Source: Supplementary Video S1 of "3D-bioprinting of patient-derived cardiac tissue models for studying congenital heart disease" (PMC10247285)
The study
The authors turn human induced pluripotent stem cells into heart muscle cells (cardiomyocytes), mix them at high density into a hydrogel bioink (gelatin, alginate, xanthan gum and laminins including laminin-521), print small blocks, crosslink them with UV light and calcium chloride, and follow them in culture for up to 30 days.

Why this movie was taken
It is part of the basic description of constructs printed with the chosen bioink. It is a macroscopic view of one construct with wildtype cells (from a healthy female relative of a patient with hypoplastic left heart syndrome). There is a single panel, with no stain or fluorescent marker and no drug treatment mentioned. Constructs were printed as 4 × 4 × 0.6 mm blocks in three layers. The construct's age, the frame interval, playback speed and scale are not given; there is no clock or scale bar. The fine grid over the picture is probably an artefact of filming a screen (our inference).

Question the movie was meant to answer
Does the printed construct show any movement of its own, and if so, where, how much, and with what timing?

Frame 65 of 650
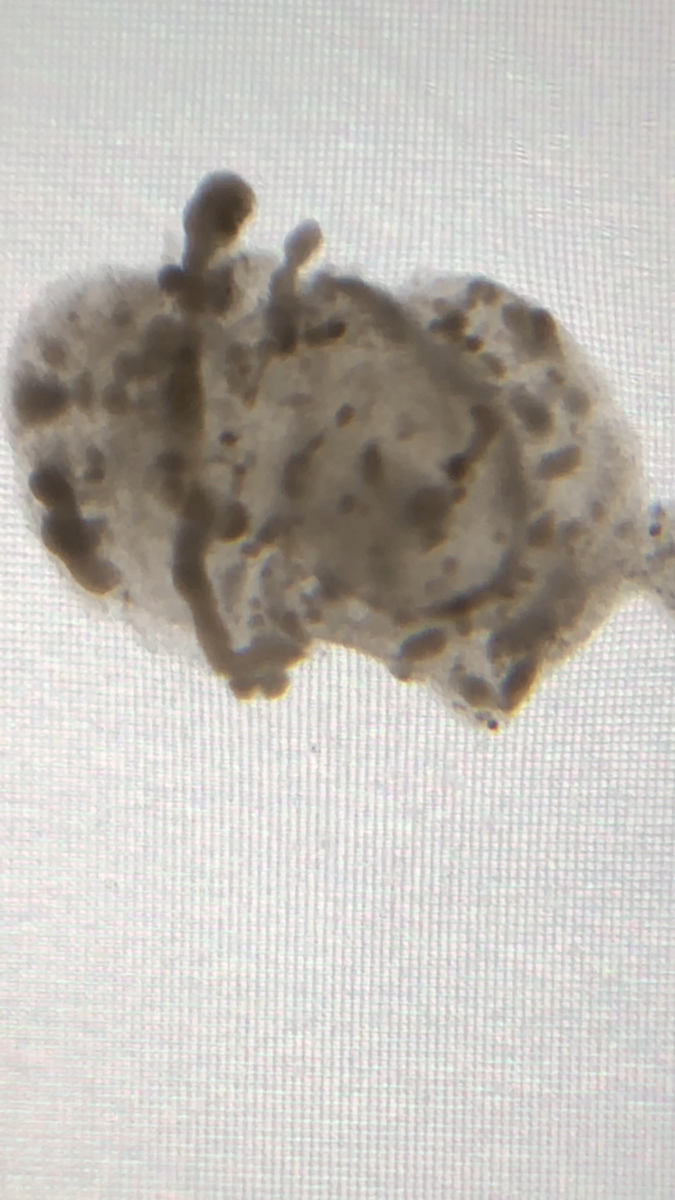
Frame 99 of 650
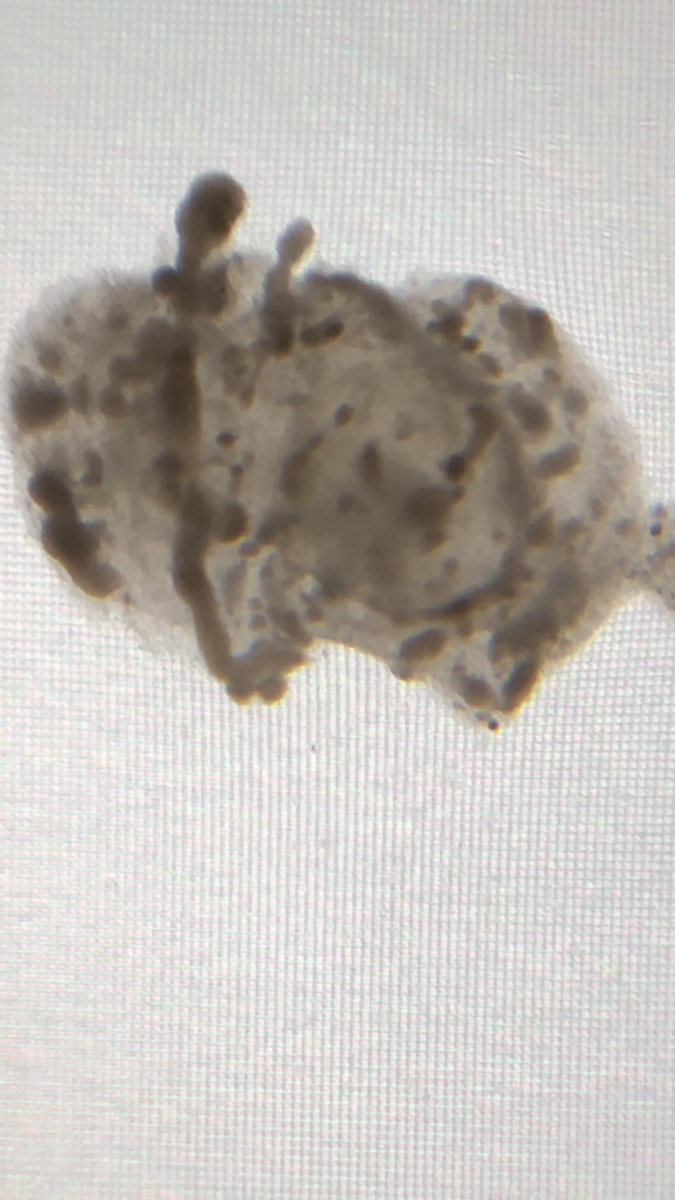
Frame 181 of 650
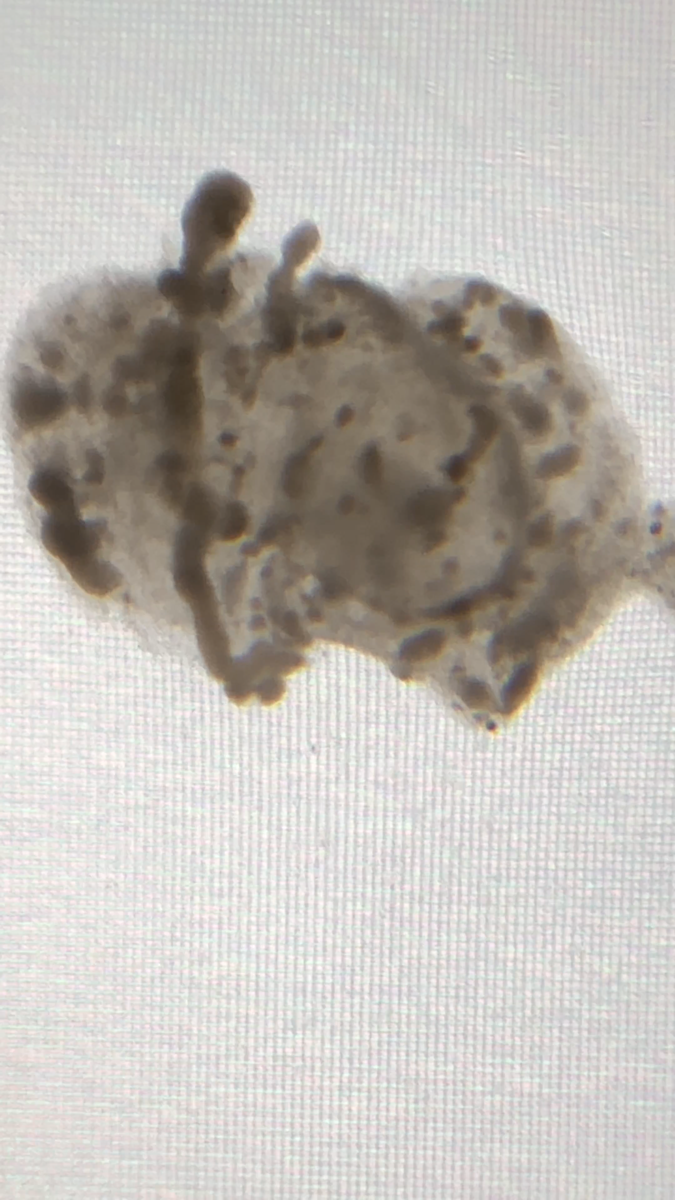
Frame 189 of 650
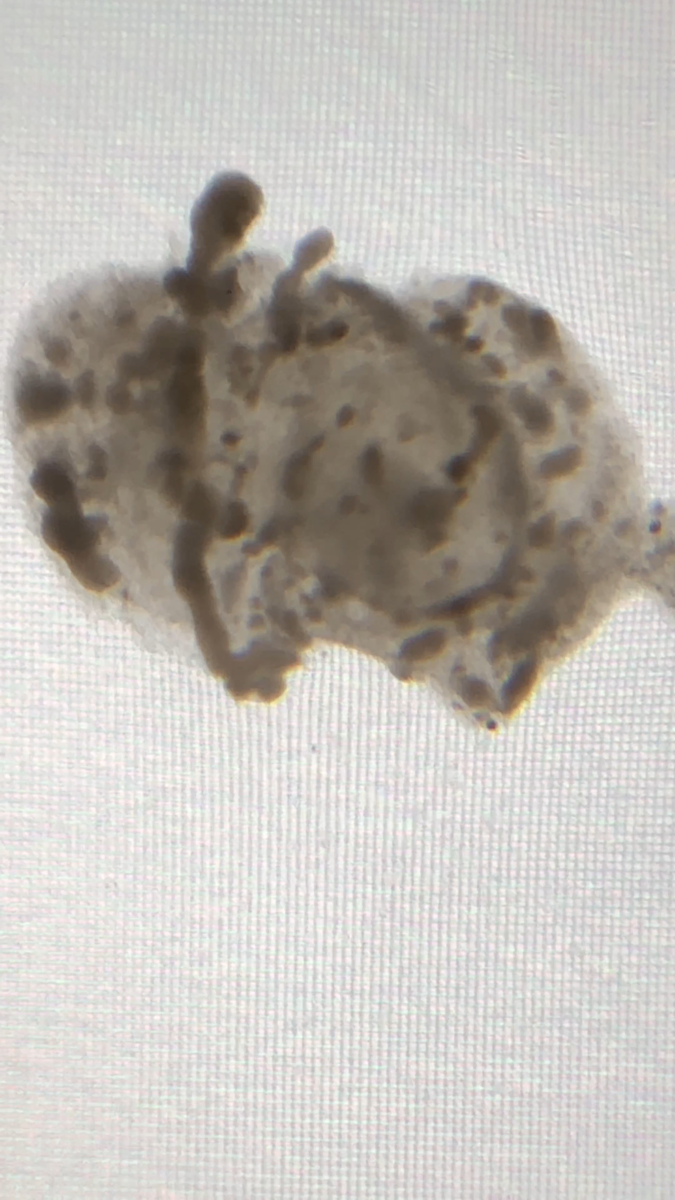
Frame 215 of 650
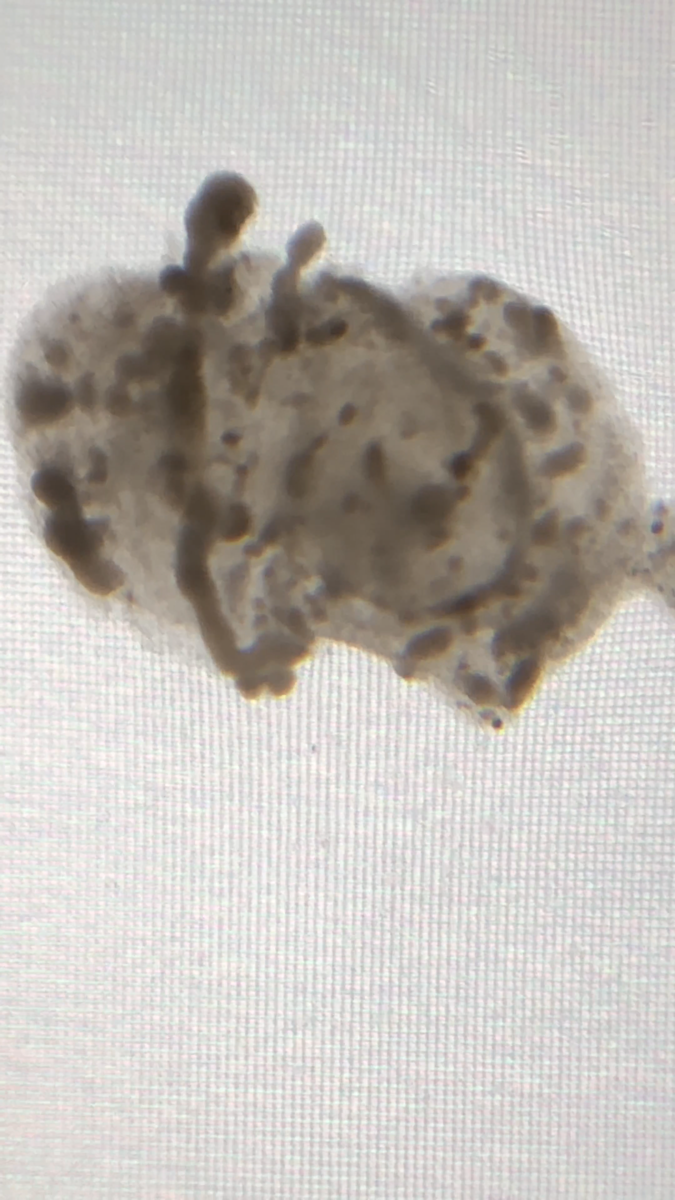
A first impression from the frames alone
A third, rather regular rhythm in the pointed corner, which seems to follow the knobs for three beats and then slips away. Seen: the corner's shortenings start near frames 59, 199, 333, 491 and probably 641, so they are 134 to 158 frames apart. Against the knob onsets (23, 177, 303, 415, 535) the corner is late by 36, 22, 30, 76 and 106 frames. Against the margin beats beside it, the lag also varies widely, so a fixed 3:2 response to the margin does not fit even though the average periods are near 3:2. Inference: the corner is a third pacemaker cluster. Its early near-constant lag to the knobs could be weak coupling that failed, or simply two free rhythms that matched while the knobs' cycle was long. The notes count two main rhythms; three in one small block would point to several electrically separate cell islands. The last corner onset is uncertain because the picture shifts at frame 649.

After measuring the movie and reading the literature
Printed heart tissue beats to three rhythms
In one lab-printed block of human heart muscle, a small corner contracted five times on its own steady beat, out of step with two other beating parts, and its apparent brief following of its neighbour is no more than chance could give.

What cannot be tested comes first: there is no calcium, voltage, connexin or long recording of this construct, and its age is unknown. What follows is mechanics from one block and five corner beats.

A printed block of heart muscle should beat as one only if its cells are electrically joined. Here two clumps at the pointed corner draw together in 5 of 5 events, starting near frames 57, 197, 331, 491 and 641, by 2.9-3.8 px of 47, while local area falls 6-8% against a resting scatter of 0.3%. The reader's frames are right to within a few. The doubtful last beat is genuine, running from 641 to 647 before the picture jumps.

The shortening looks active and local. Areas of the same size elsewhere change by 2% or less at those times. Of the knob and margin beats that can test passive pulling, 7 of 7 give at most 0.95 px in the corner; the other five overlap a corner beat or its relaxation. Two of the five corner beats start when knobs and margin are both still. Against this, the other three start near the peak of a knob contraction, and the tip-to-left-clump distance lengthens during each beat. Raw crops show the movement.

The corner's rhythm differs: mean interval 146 frames, against 128 for the knobs and about 95 for the margin, and it is the steadiest (CV 8% against 14%). Margin timing rests on displacement and is less certain. Corner beats show no preferred phase in either other cycle (p = 0.63 and 0.86). The lags to the knobs, 33, 19, 26, 74 and 104 frames, suggest following then slipping, but independent rhythms give three such similar lags 18% of the time. So a third rhythm is well supported, a third pacemaker is a reasonable inference, and coupling is unsupported, though five beats cannot exclude it.

Video S2 shows one rhythm, so the method does not invent extra ones; it may be another construct.

The paper cites this movie for 'uniformly contractile' cells and plots averaged displacement only. It mentions regions of beating before whole-construct coordination at about one week. All seven figures were opened and none shows beat timing. Averaged displacement would hide several rhythms (inference). Free-running human cardiac islands are already known, most closely as spheroid pairs that overtake each other until compressed (PMC8313529). What remains is a measured new instance inside one printed block. Many minutes of calcium imaging of corner, margin and knobs, with age recorded, would settle coupling.

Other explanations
1. Passive stretching, pivot or tilt: about 5%. For: the corner moves bodily with the margin; 3 of 5 onsets fall during knob deflection. Against: 2 of 5 start with all else still; 7 of 7 testable knob or margin beats give at most 0.95 px; neighbouring areas do not shrink equally.
2. Corner driven by margin or knobs with variable delay or block (such as 3:2): about 10%. For: average margin and corner periods are near 3:2; first three knob lags are similar. Against: lags 19-104 frames, phases scattered. Conduction varying by most of a cycle is unlikely (inference).
3. Own pacemaker plus weak intermittent coupling to the knobs (a sub-case of the best explanation, not additive): about 10%. For: lags 33, 19, 26, all near peak knob contraction. Against: 18% by chance. Not excluded.
4. Grid, camera, splice or tracking artefact: about 3%. Against: distances cancel camera shift; no adjacent kept frames identical; visible in raw crops.

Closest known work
NEAREST, opened: PMC8313529. Two human iPSC cardiac spheroids beat independently at 0.86 and 1.54 Hz, one overtaking the other, until compression synchronised them. Same: free-running human cardiac islands. Differs: separate spheroids between plates; here three rhythms inside one printed gel block. What is left as new is only this instance and its measurement.
PMC7854667 (opened): bioprinted iPSC cardiac microtissues; scar regions give sporadic calcium islands and activation delays. Differs: deliberate scars, delays rather than three free rhythms.
PMC9693247 (opened): printed scaffold seeded with cardiomyocytes synchronous by day 6; says embedded cells may take longer to synchronise.
PMC5496874 (opened) and PMC7968457 (opened): printed patches integrated electrically, or with contraction transmitted across them; the opposite outcome.
PMC6131510, PMC13336075, PMC9165491 (opened passages): no multi-rhythm result found.
PMC8402139, PMC6795503 (opened): reviews; asynchronous beating is a stated problem of non-conductive constructs.
PMC517946 (abstract only): rat myocytes separated in agarose beat independently until contact.

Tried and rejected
Blind ICA of strain maps mixed the rhythms and was not used. The first dense tracking run timed out and was completed in a check. Local strain at the lower-right margin did not separate margin from knob, so the margin rhythm rests on displacement and its origin, possibly out of view, is untested. The foot was considered as a fourth rhythm, but its strain follows the knobs in 5 of 5 beats; the left clump's weak strain gave no clear separate train. My earlier wording that margin and knob beats cause no corner shortening was narrowed to the 7 beats that can test it. Beats per minute are not given: no frame interval is stated.

